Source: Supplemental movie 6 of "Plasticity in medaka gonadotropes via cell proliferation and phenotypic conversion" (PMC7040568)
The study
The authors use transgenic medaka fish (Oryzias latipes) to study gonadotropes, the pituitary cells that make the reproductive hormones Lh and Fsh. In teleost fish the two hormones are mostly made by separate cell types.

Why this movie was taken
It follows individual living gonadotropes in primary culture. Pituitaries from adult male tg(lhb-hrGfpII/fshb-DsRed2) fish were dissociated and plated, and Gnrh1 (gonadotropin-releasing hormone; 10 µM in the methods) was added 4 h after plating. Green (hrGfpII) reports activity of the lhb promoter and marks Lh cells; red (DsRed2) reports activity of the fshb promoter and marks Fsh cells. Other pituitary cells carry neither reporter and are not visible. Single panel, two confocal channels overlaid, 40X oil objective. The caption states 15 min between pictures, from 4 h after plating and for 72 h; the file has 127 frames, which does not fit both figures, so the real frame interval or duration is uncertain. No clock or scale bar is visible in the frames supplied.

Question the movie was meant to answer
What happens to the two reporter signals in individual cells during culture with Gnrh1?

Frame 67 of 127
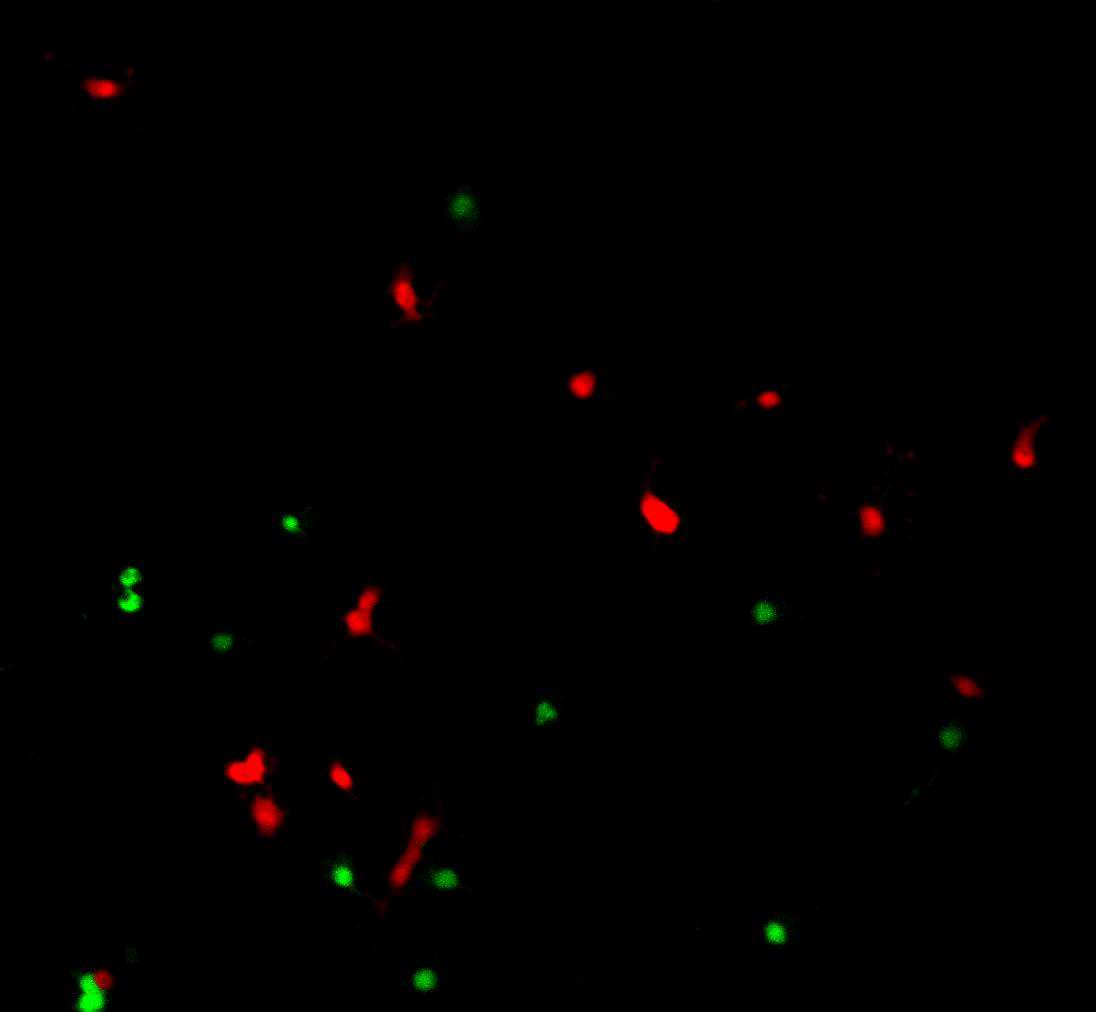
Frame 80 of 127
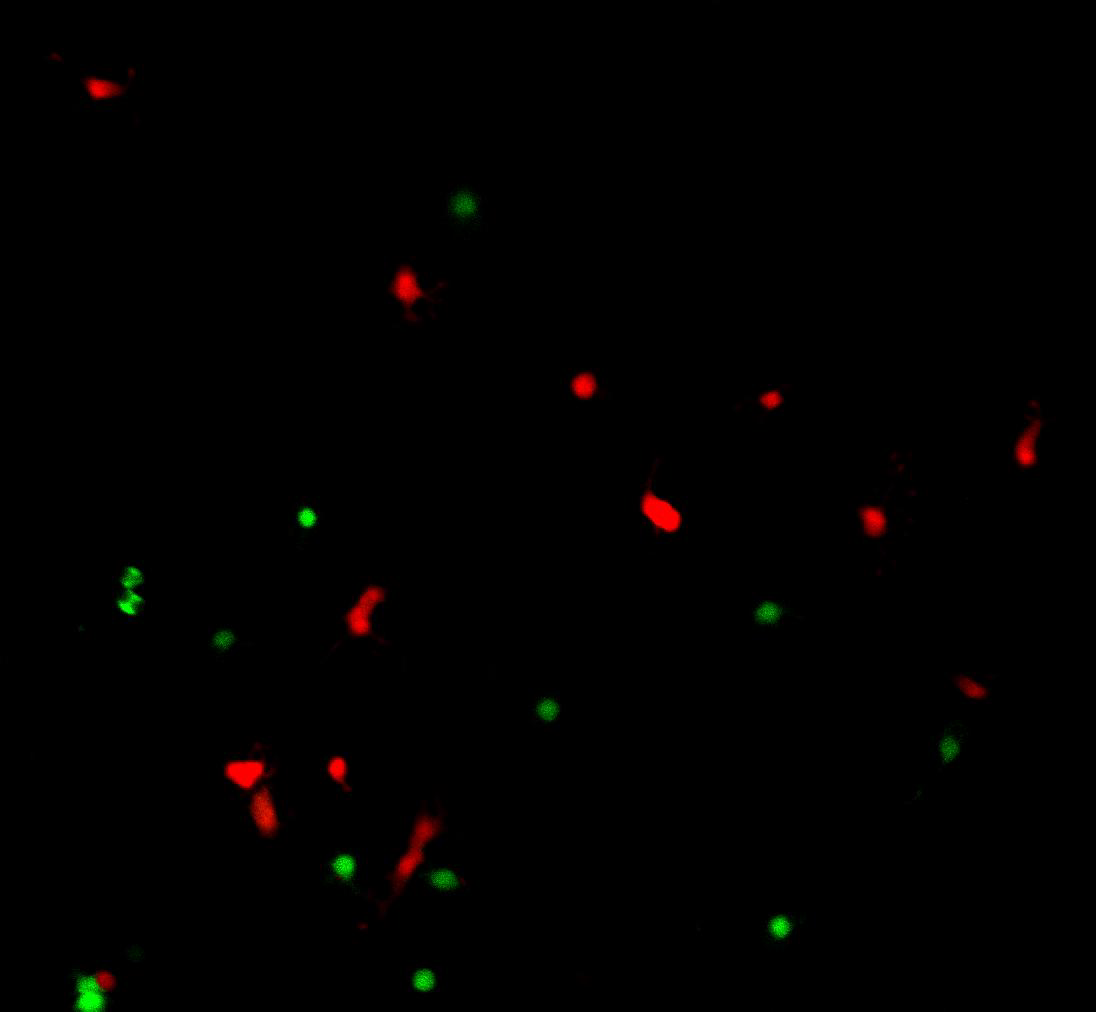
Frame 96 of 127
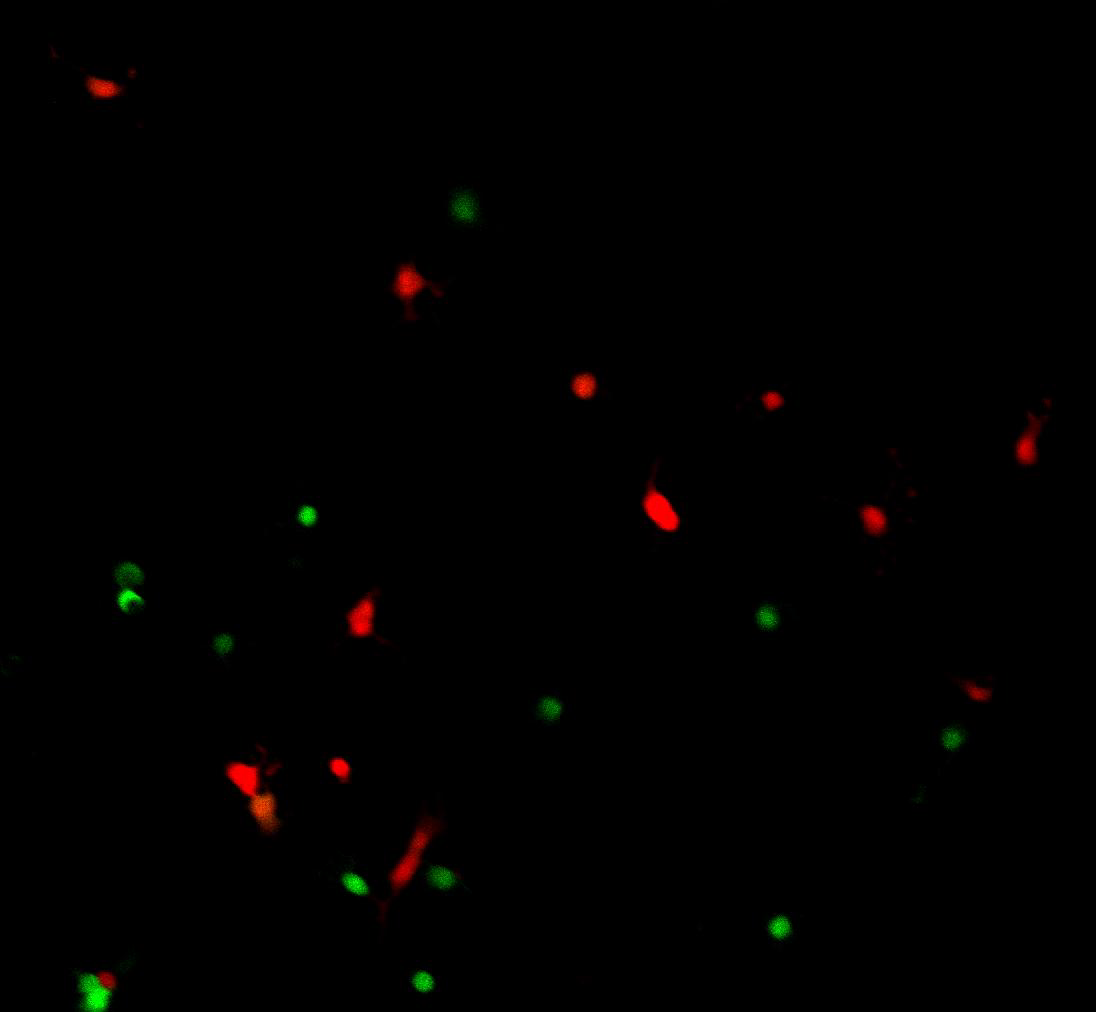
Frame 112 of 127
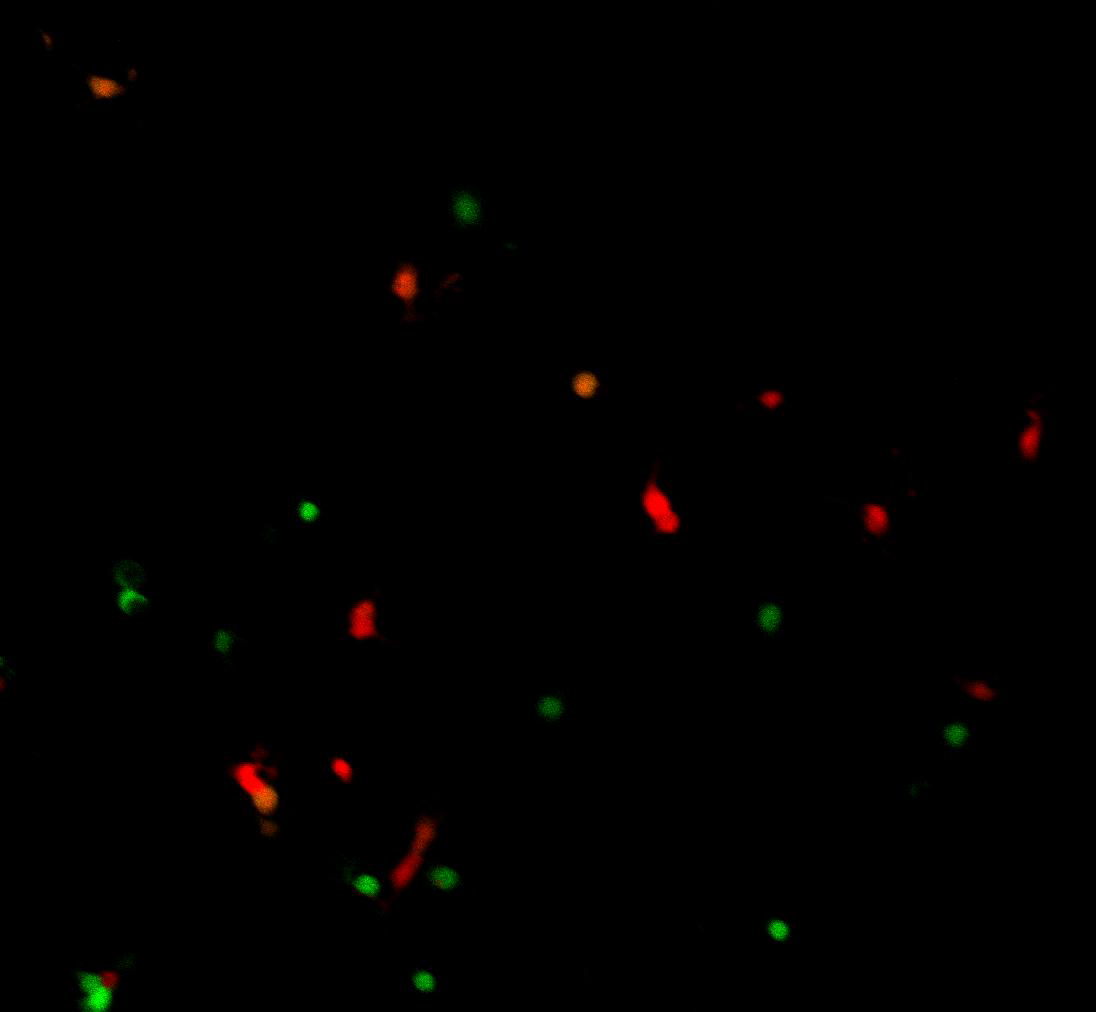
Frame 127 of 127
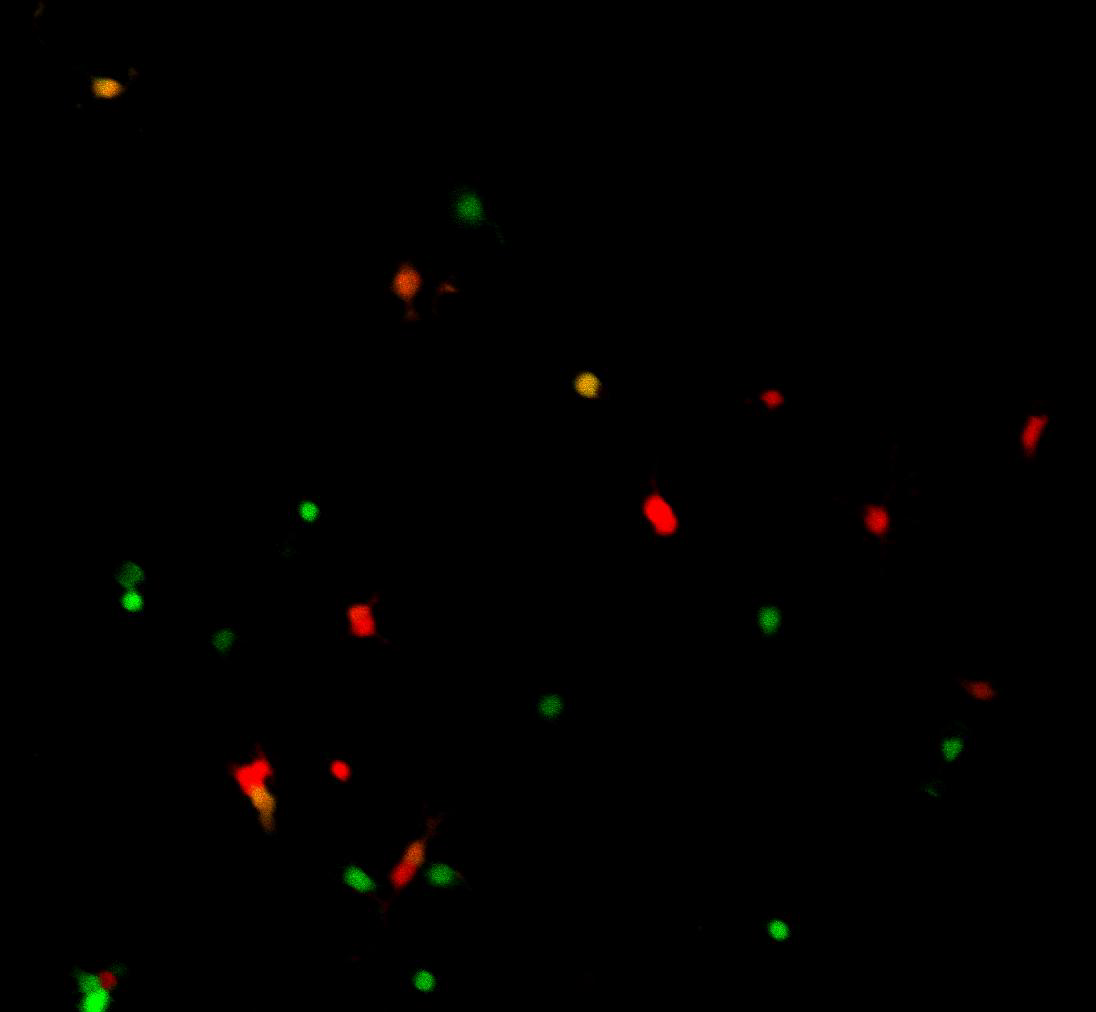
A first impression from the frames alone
Touching Fsh sisters or neighbours respond unequally: one gains the lhb reporter, its partner barely does. Seen: in the lower pair the upper cell turns clearly double-labelled by frames 123-127 while the attached lower cell stays almost DsRed2-only. The mid-field pair shows the same bias more faintly. Both partners share medium, Gnrh1 and culture history. Inference: readiness to activate lhb is set inside the cell (receptor level, chromatin, previous hormone state), and little reporter passes between the partners. The responder is not the cell whose process the moving Lh neighbour reaches, so direct Lh contact is a poor explanation. Some of the late brightening comes from the upper cell shortening, but that cannot by itself change the ratio of the two reporters.

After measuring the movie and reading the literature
Touching Fsh cells can differ in lhb activation
In one dish of fish pituitary cells given the hormone Gnrh1, one cell in each of two touching pairs of Fsh cells began to show the reporter for lhb while its partner did not by the end of the movie, which is no more than chance would give because unpaired Fsh cells are just as divided.

What cannot be settled comes first. Two pairs in one field are too few to show whether contact matters, and receptors, mRNA and depth were not measured.

In medaka, Lh and Fsh are mostly made by different cells. In this culture with Gnrh1, some Fsh cells (red) switch on the lhb reporter (green) late in the movie. The first reader noted that in touching Fsh pairs one partner does so and the other barely does. This is real in 2 of 2 pairs. In the lower pair the upper cell's green/red ratio climbs from about 0.013 to 0.28 while its partner ends at 0.028; in the mid pair the values are 0.09 and 0.014. Red bleed-through cannot explain it, because equally bright red cells show no green. Rounding adds to the last brightening but does not make the ratio. A third group looks alike, but its converter had begun before it fully abutted its red neighbours.

The useful comparison is with the 8 Fsh cells that touch no other Fsh cell: 3 convert strongly, 1 weakly, 4 not at all. With such a split, two discordant pairs out of two is unremarkable (P=0.25). The pairs therefore add little beyond the fact that Fsh cells differ. The other culture movie, without stated Gnrh1, has one pair, and neither partner converts, so unequal pairs repeat in 0 of 1 testable movie.

The inference that readiness is set inside the cell is possible but untested; chance or late onset fits as well, and the silent lower partner rises slightly in the last frames. The argument against Lh contact is weaker than stated: the right-hand Lh cell has a faint process pointing toward the pair near the time of onset. Still, contact is not needed, since the strongest converters are solitary at the end. 'Sisters' is unsupported, as the pairs exist at frame 1.

The source paper already reports that only a fraction of Fsh cells convert and that 16 of 29 respond to Gnrh1, and suggests that only cells gaining Gnrh receptors convert. Its Fig 6A is this field and shows the unequal lower pair without comment. The 7 of 18 cells I count is above the paper's 11%, so this field may not be typical. Other papers show weak coupling of FSH output in tilapia, uncoordinated prolactin transcription in single cells, but also calcium transfer between touching medaka gonadotropes and coordination in tissue.

Verdict: observation confirmed, interpretation partly supported, a small case of known cell-to-cell variation.

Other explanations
1. Contact or process input from an Lh cell (about 10%). Not excluded, and the first reader dismissed it too easily: besides the left Lh cell, whose side is joined by a process to the silent partner, the right Lh cell shows a faint green wisp pointing toward the pair around frames 90-105, near the responder's onset, and a green speck at the pair junction at frame 61. Against its being necessary: the strong converters have no touching gonadotrope at frame 127, and one Fsh cell that adjoined a faint Lh cell in frames 1-61 stayed red. Against its being sufficient: in file 4 (without Gnrh1) an Fsh cell clasps an Lh cell for hundreds of frames with green apparently confined to the Lh body, though overlap prevents a clean measurement there.
2. Lateral inhibition between touching Fsh cells (about 7%). 2 of 2 pairs fit it, P=0.25 against chance. The central Fsh cluster has no converter and the trio's converter began before full contact.
3. Unlabelled or Lh cell over or under the responder (about 5%). No green cell moves there and green follows the red outline, but there is no z-stack, and the paper says unlabelled cells can begin making hrGfpII.
4. Depth, thickness, bleed-through or bleaching (about 3%). Partners have similar red (112 and 125) and a tenfold ratio difference at frame 127. A depth difference would not change the ratio by this much (inference).
5. Sister cells with unequal fate: untestable. The pairs are present at frame 1.

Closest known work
Nearest: PMC7040568 (opened, the source). Same cells and same field; it reports that only some Fsh cells convert and that only some answer Gnrh1. Left as new: only the remark that touching partners can differ, in 2 pairs.
PMC4815020 (opened, passages): tilapia FSH response to GnRH is largely unaffected by gap-junction blockers, LH response is abolished. Same theme of weakly coupled Fsh cells; different readout.
PMC7842944 (opened, passages): medaka Lh cells pass calcium soma to soma but not through extensions; it cites Lh-to-Fsh transfer. This goes against assuming that touching gonadotropes do not signal.
PMC3075210 (opened, passages): prolactin transcription is heterogeneous and uncoordinated between single cells. Same principle, other gene and species.
PMC4749562 (opened, passages): prolactin transcription is locally coordinated through gap junctions in adult tissue. This is a contrast.

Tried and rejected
Rejected as sole cause: bleed-through, spliced frames, shortening. Excess discordance in pairs: tested, not found, low power. The automatic track of the lower-left converter slipped onto its red neighbours late, so its late values are not used. In file 4, green at Fsh-Lh contacts is overlap and cannot be scored; its Fsh pair left the close crop, so whole-field views and component measurements were used. My earlier wording that the unpaired cells touch no gonadotrope was wrong for one cell, which adjoined a faint Lh cell early; corrected. My earlier wording that contact has no detectable influence was narrowed.

